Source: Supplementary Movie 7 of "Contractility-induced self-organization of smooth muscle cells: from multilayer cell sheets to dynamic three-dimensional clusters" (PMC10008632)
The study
The authors culture bovine aortic smooth muscle cells (passages 3-10) on flat surfaces, where dense cell layers give rise to three-dimensional clusters. They film the cultures and use physical models to ask how the clusters arise and how they change with time.

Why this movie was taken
It is part of the basic description of cluster behaviour, here for two clusters lying close to each other. It is a single panel of transmitted light (phase contrast) time-lapse, with no fluorescent marker; no drug treatment is mentioned for this movie. The large, dark, rounded bodies are the clusters; the elongated cells around them belong to the surrounding smooth muscle cell layer. The clock is in hours:minutes and runs from 00:00 to 24:00, with one frame about every 20 min (73 frames). Scale bar 100 µm. Which surface (culture plastic or fibronectin-coated glass) and which seeding density were used here is not stated.

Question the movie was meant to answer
What happens over time to the position, shape and outlines of two neighbouring clusters, and to the cells around them?

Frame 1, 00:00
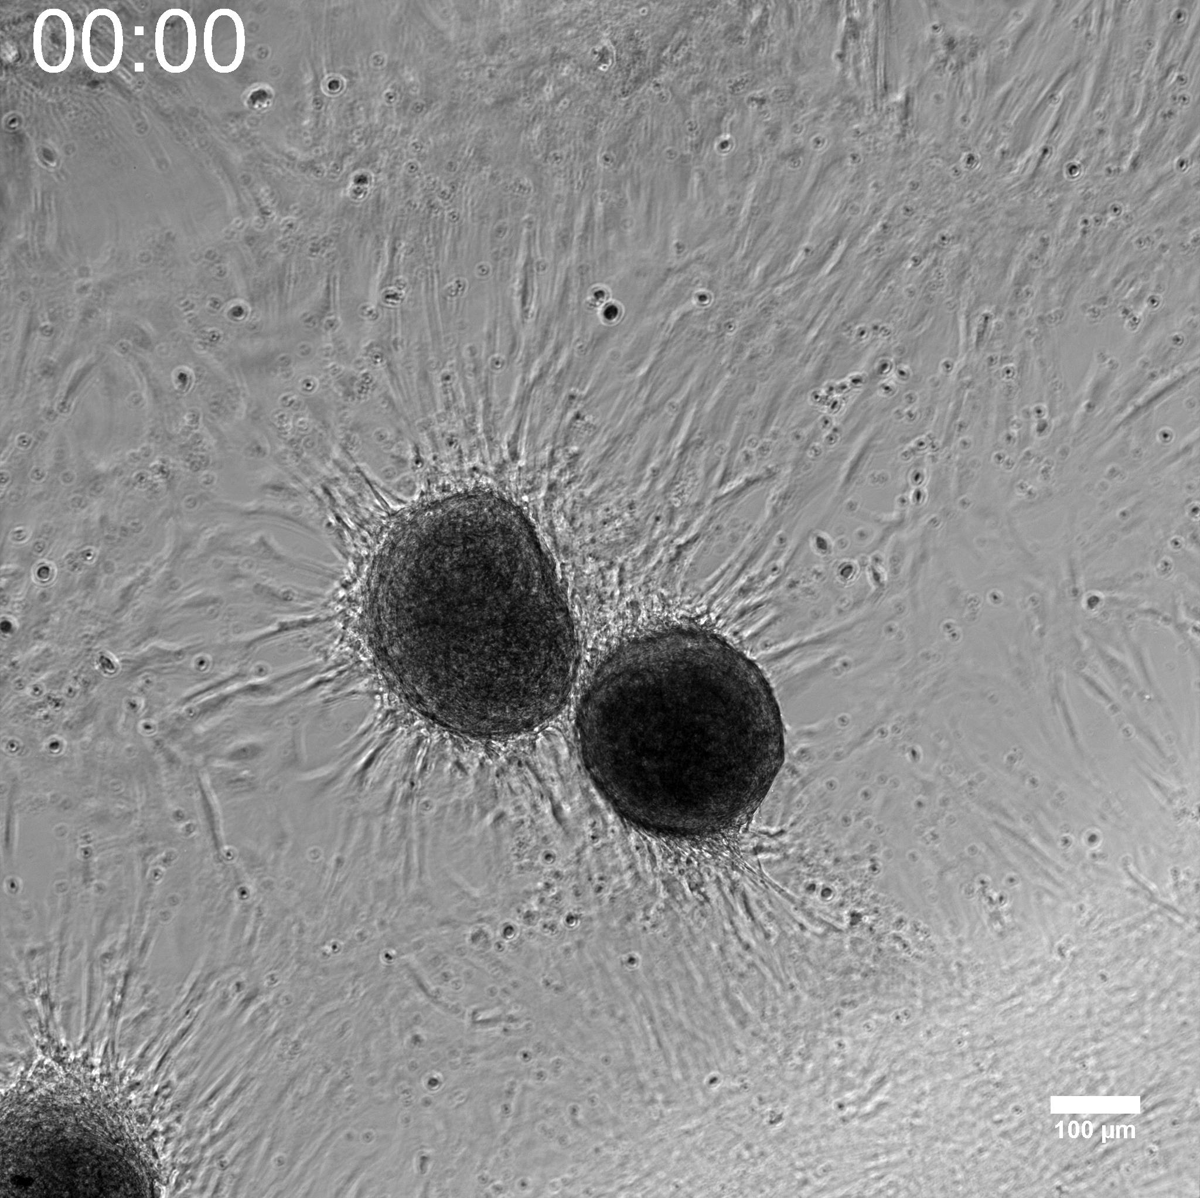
Bovine aortic smooth muscle cells normally contract and bear tension in the artery wall; in dense culture they pull on their substrate through integrin adhesions and on one another through cell-cell junctions, using actomyosin. When that pull outweighs the layer's grip on the surface, cells can be drawn together into a three-dimensional mass, and its cohesion, acting like a surface tension, tends to round it up.

Here that process is already well advanced. Two compact clusters, roughly 230 by 280 µm and 225 µm across, lie almost in contact, and a third sits at the edge of the field. Many cell layers block the transmitted light; the rounder cluster is the darker, so it is probably thicker or more compact. Its smooth outline, with flattened cells seemingly wrapped around the rim, suggests a tensed surface, while its neighbour is still ovoid. Neither is isolated: elongated cells radiate from both into the surrounding layer, probably as load-bearing anchors. They are sparser along the outer flank of the rounder cluster, so the pull on it may be uneven. Between the clusters, crowded cells fill the narrow cleft and could form a bridge.

The movie tests whether adhesion and contraction bring the pair together and fuse them, or whether their anchorage holds them apart.

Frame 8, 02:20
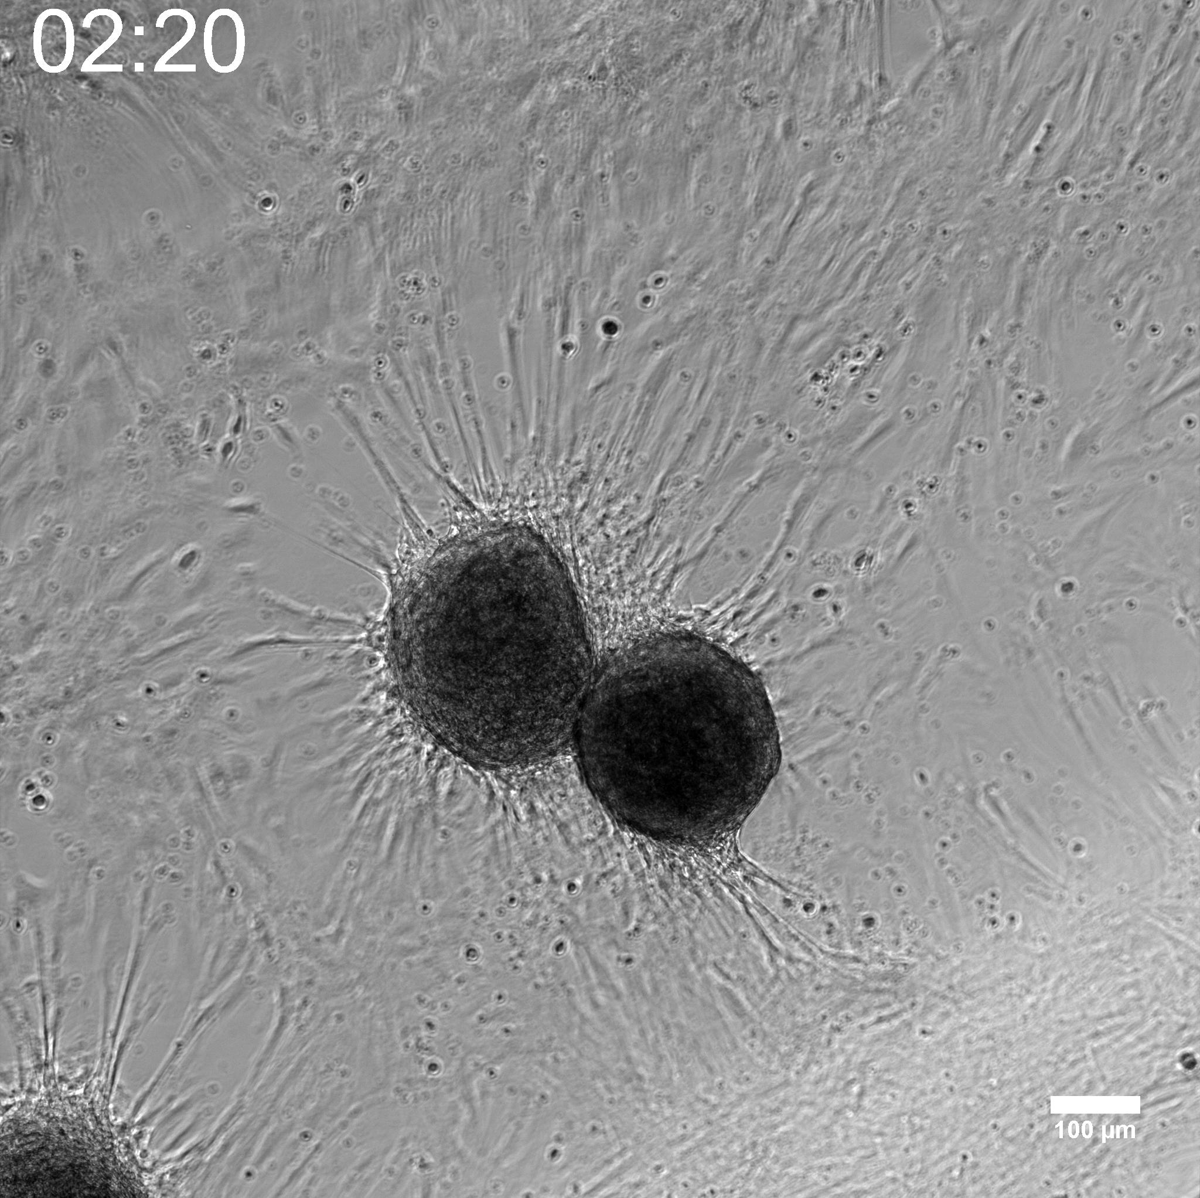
The two clusters are being pulled together, mostly by movement of the ovoid one. Its centre travels roughly 40 µm toward its rounder partner, which shifts less than 10 µm. The centres end up about 35 µm closer, and the narrow gap gives way to a broadening contact within about the first 80 minutes. Contraction of the crowded cells bridging the cleft is the likely motor, though uneven pull from the surrounding layer could contribute.

The outer anchors resist. Behind the moving cluster, radiating cells become long, thin and straight, with clearer spaces between them, as expected of cells stretched under load while still gripping the layer. On the rounder cluster's far side, cells draw into a taut bundle that pulls its rim into a corner, probably helping to hold it in place. The third cluster moves the other way, away from the pair, also trailing straightened cells, so a uniform drift of the field cannot explain these motions.

Both outlines remain distinct: this is contact, not yet fusion.

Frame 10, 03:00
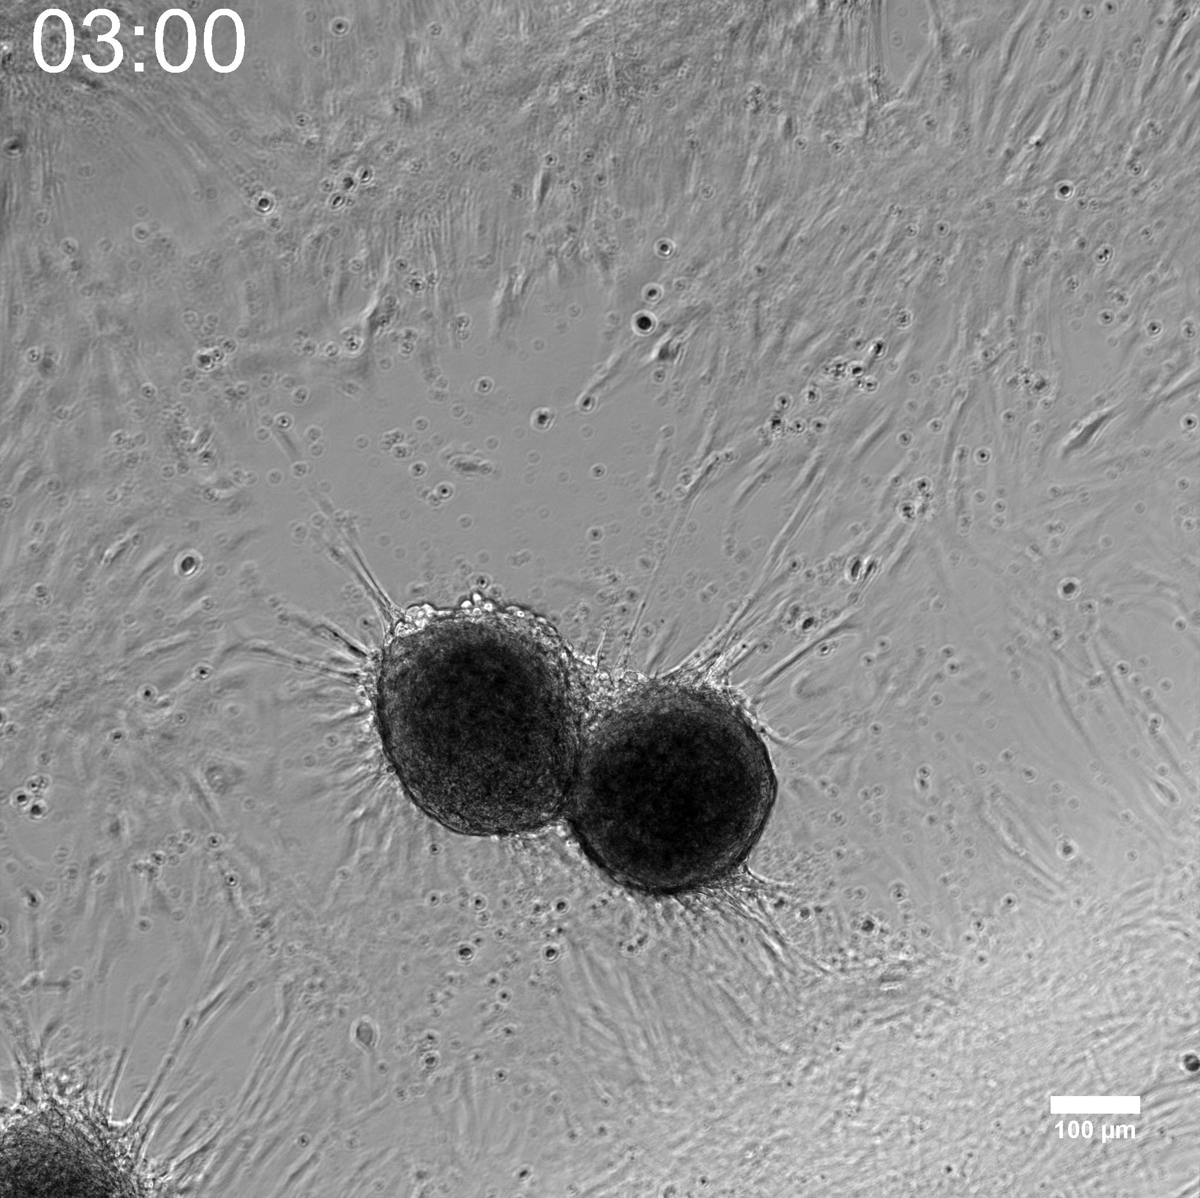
The anchorage on one side of the pair has failed, and both clusters recoil toward the side that still holds. By 02:40 most of the stretched cells behind the ovoid cluster have lost their span, leaving a nearly bare zone crossed by a few thin threads. The layer facing it ends in short, retracted cells, while rounded, bright cells or blebs crowd the freed rim, so the strands probably broke or detached under tension.

The ovoid cluster jumps about 55 µm in the first 20 minutes and 35 µm in the next. Its partner moves about 60 µm in all, dragged along or pulled by its own remaining anchors. Their centre spacing barely changes, so they travel as a coupled unit, turning slightly. This strengthens the case for uneven pull from the layer, rather than the bridge alone, as a motor.

Unloaded, the ovoid cluster shortens from about 270 to 240 µm and darkens, as expected if cohesion and cortical contraction round and thicken it. The boundary between the two persists.

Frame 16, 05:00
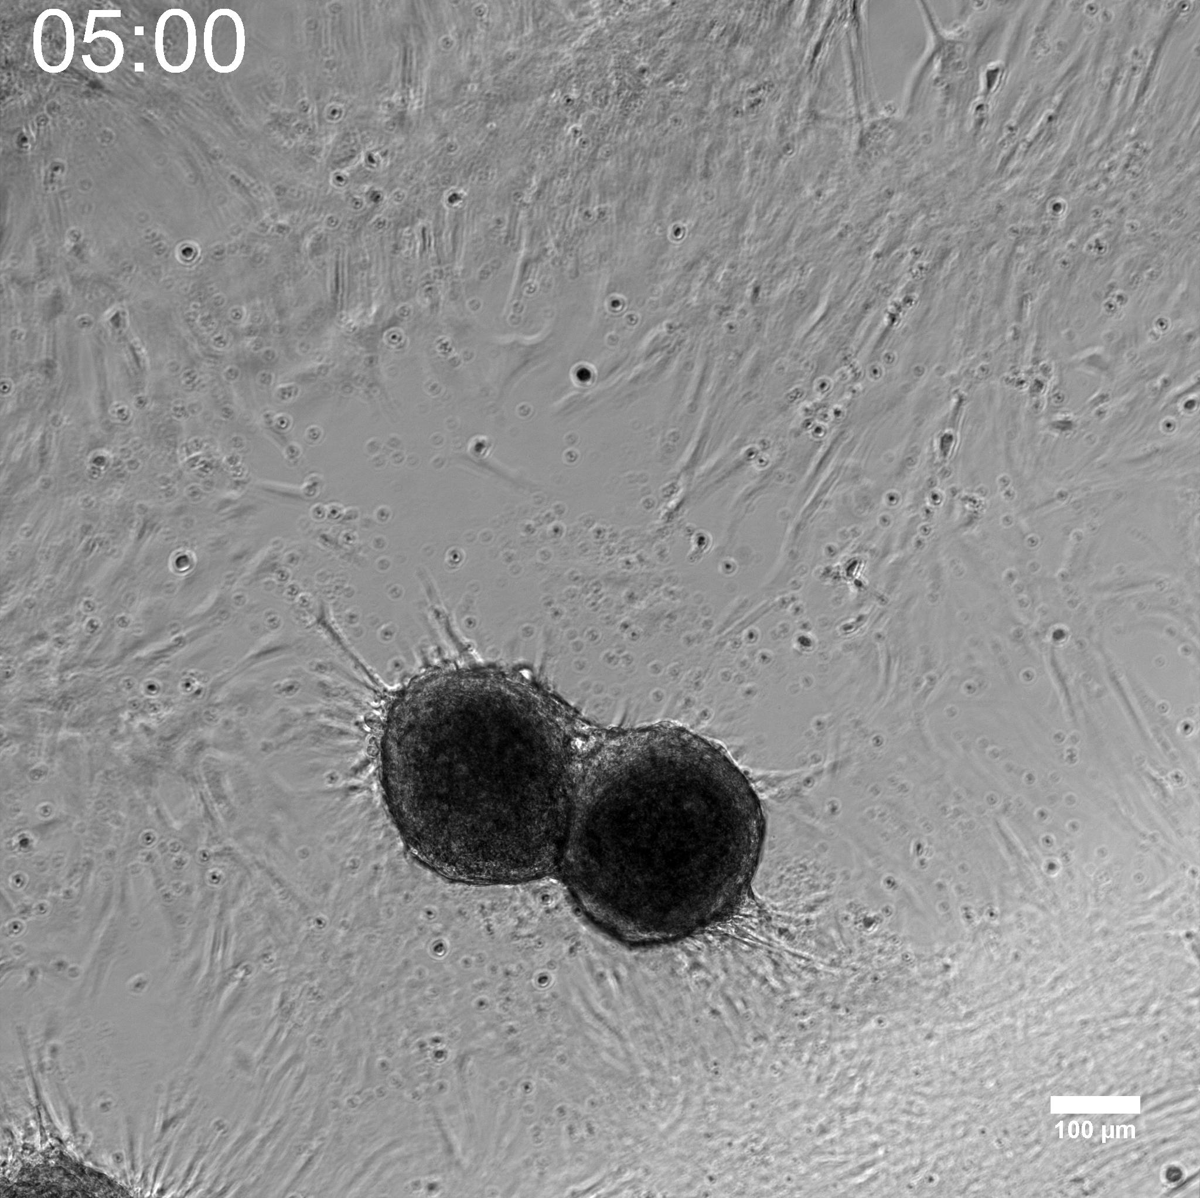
The pair keeps relaxing toward its surviving anchors, but the recoil is slowing as stored tension is spent. Both clusters travel another 50-55 µm together. The rounder one covers about half of its distance in the first 20 minutes, then slows to roughly 5 µm per frame, while the ovoid one creeps more evenly. Such decay suits elastic tension released against viscous drag and adhesions that detach gradually.

The rounder cluster's remaining strands across the bare zone thin out, and the last long ones are gone by 04:20. Their loss brings no new jump, so they probably bore little load by then. The corner bundle on its far flank and a thin bundle on the ovoid cluster still hold.

Along the freed rim, the rounded bright cells or blebs give way to a smoother edge, probably as cells flatten into the surface, and cells now line the notch. By 05:00 short processes extend from the ovoid cluster's freed rim, possibly seeking new anchorage. Centre spacing falls only about 10 µm and the internal boundary persists, so any merging is superficial.

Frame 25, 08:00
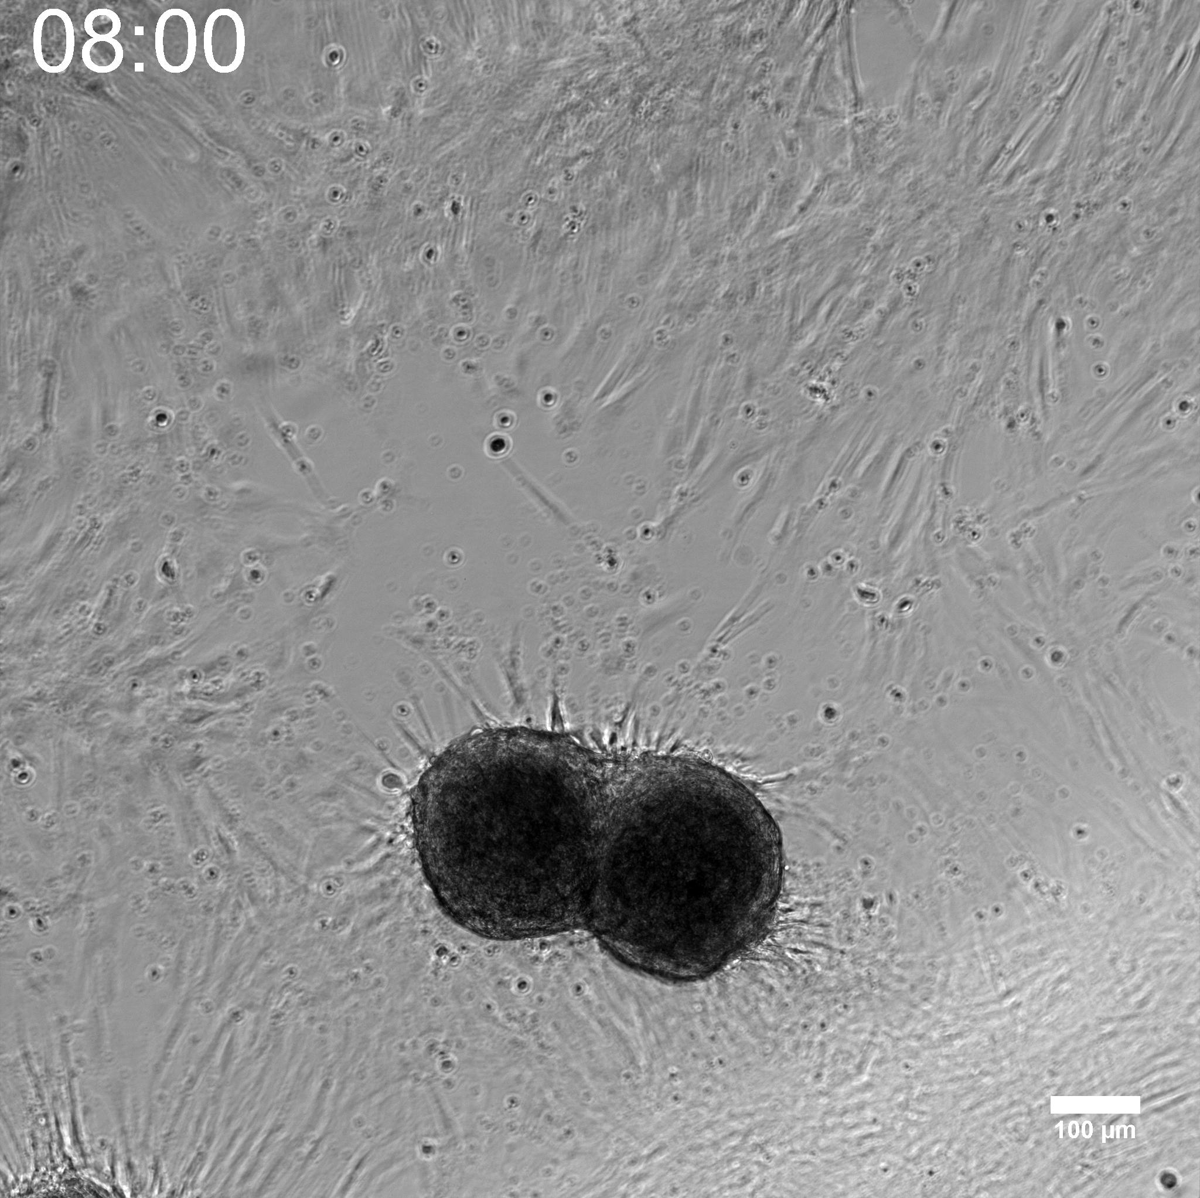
The pair has moved beyond contact into early coalescence. The centres draw another 15-20 µm closer and their junction widens by about 30 µm, mainly on the freed side. There, the bright cells in the notch give way by 06:40 to a continuous, semi-transparent tissue bridge. Surface cells probably spread across the notch, while adhesion and contractile tension shrink the exposed surface. The opposite cleft and two dark cores persist, so deep mixing is not evident.

The pair still moves toward its former anchor side, the ovoid cluster by about 70 µm and its partner by 45-50 µm. The ovoid cluster does not keep slowing, so passive recoil alone no longer explains the motion; continuing contraction is likely.

Its thin bundle disappears by 06:00 without a jump, and the corner bundle becomes a fan of shorter processes. New straight processes multiply along the freed rim, probably cells spreading outward or being stretched as the pair moves away, but they do not yet stop it.

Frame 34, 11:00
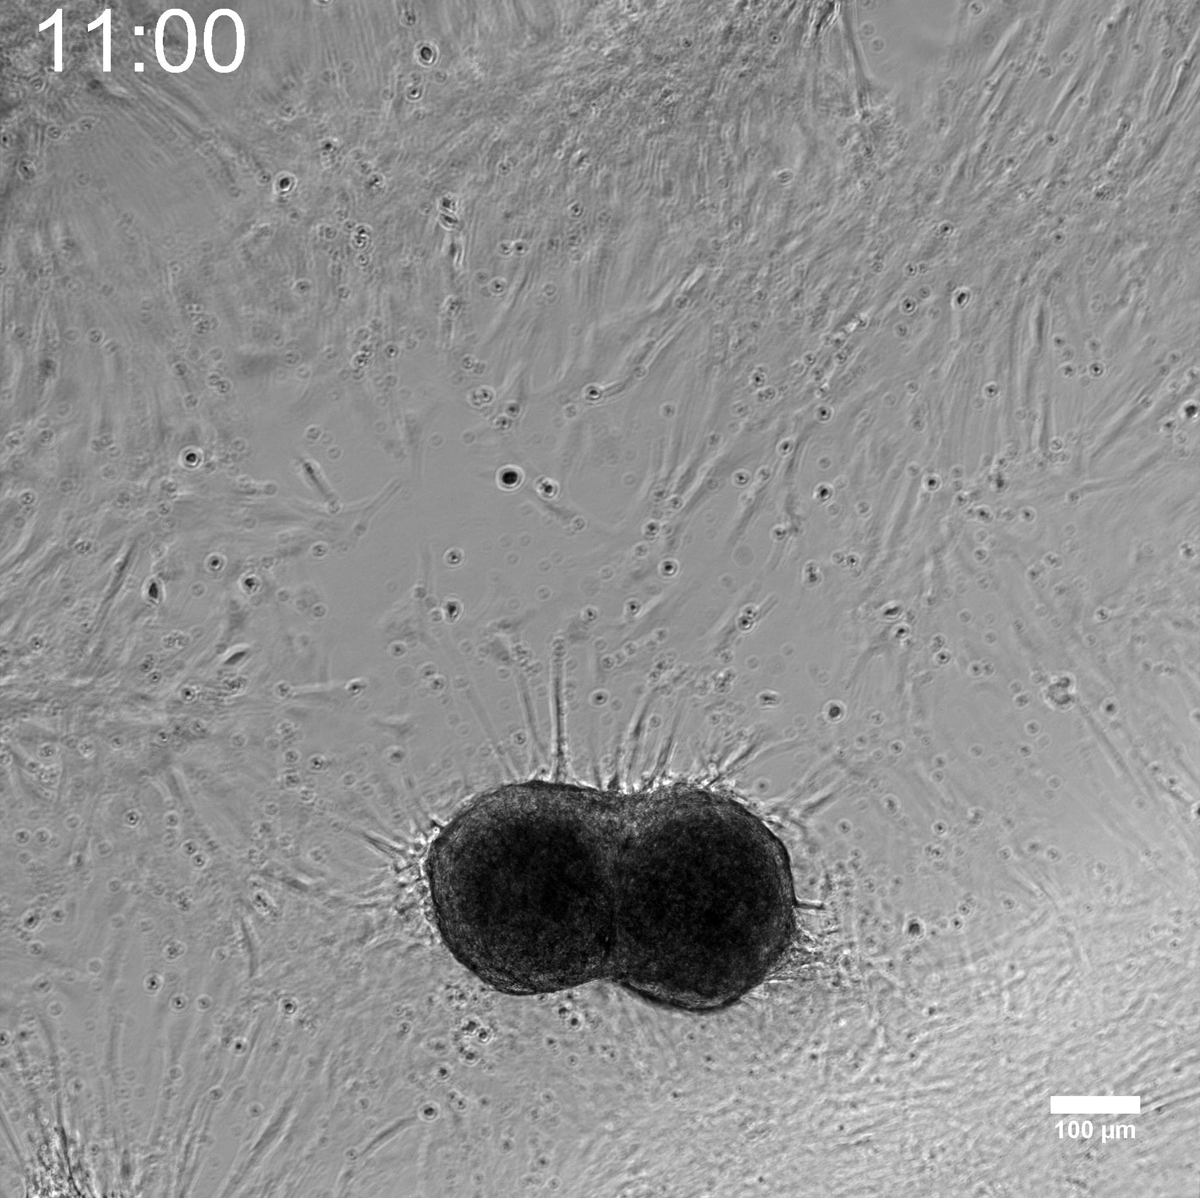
The pair is settling into a slower, more firmly anchored phase while its fusion proceeds mainly at the surface. The ovoid cluster moves another 60 µm or so toward its former anchor side and its partner about 40 µm, turning the pair slightly. About three quarters of the ovoid cluster's travel falls before 10:00; its speed then roughly halves.

The processes on the freed rim probably contribute. One grows into a straight strand well over 100 µm long: its tip first advances modestly, then stays nearly fixed while the rim recedes, suggesting that it adheres to the surface and is stretched. Similar processes lengthen beside it and on the ovoid cluster's outer flank. Spent tension elsewhere could also explain the slowing.

Both clefts become shallower, giving a more continuous outline, as adhesion and surface tension would favour. Yet the centres scarcely approach, and a paler band still separates the two dark cores, so shared surface tissue is forming faster than the interiors merge.

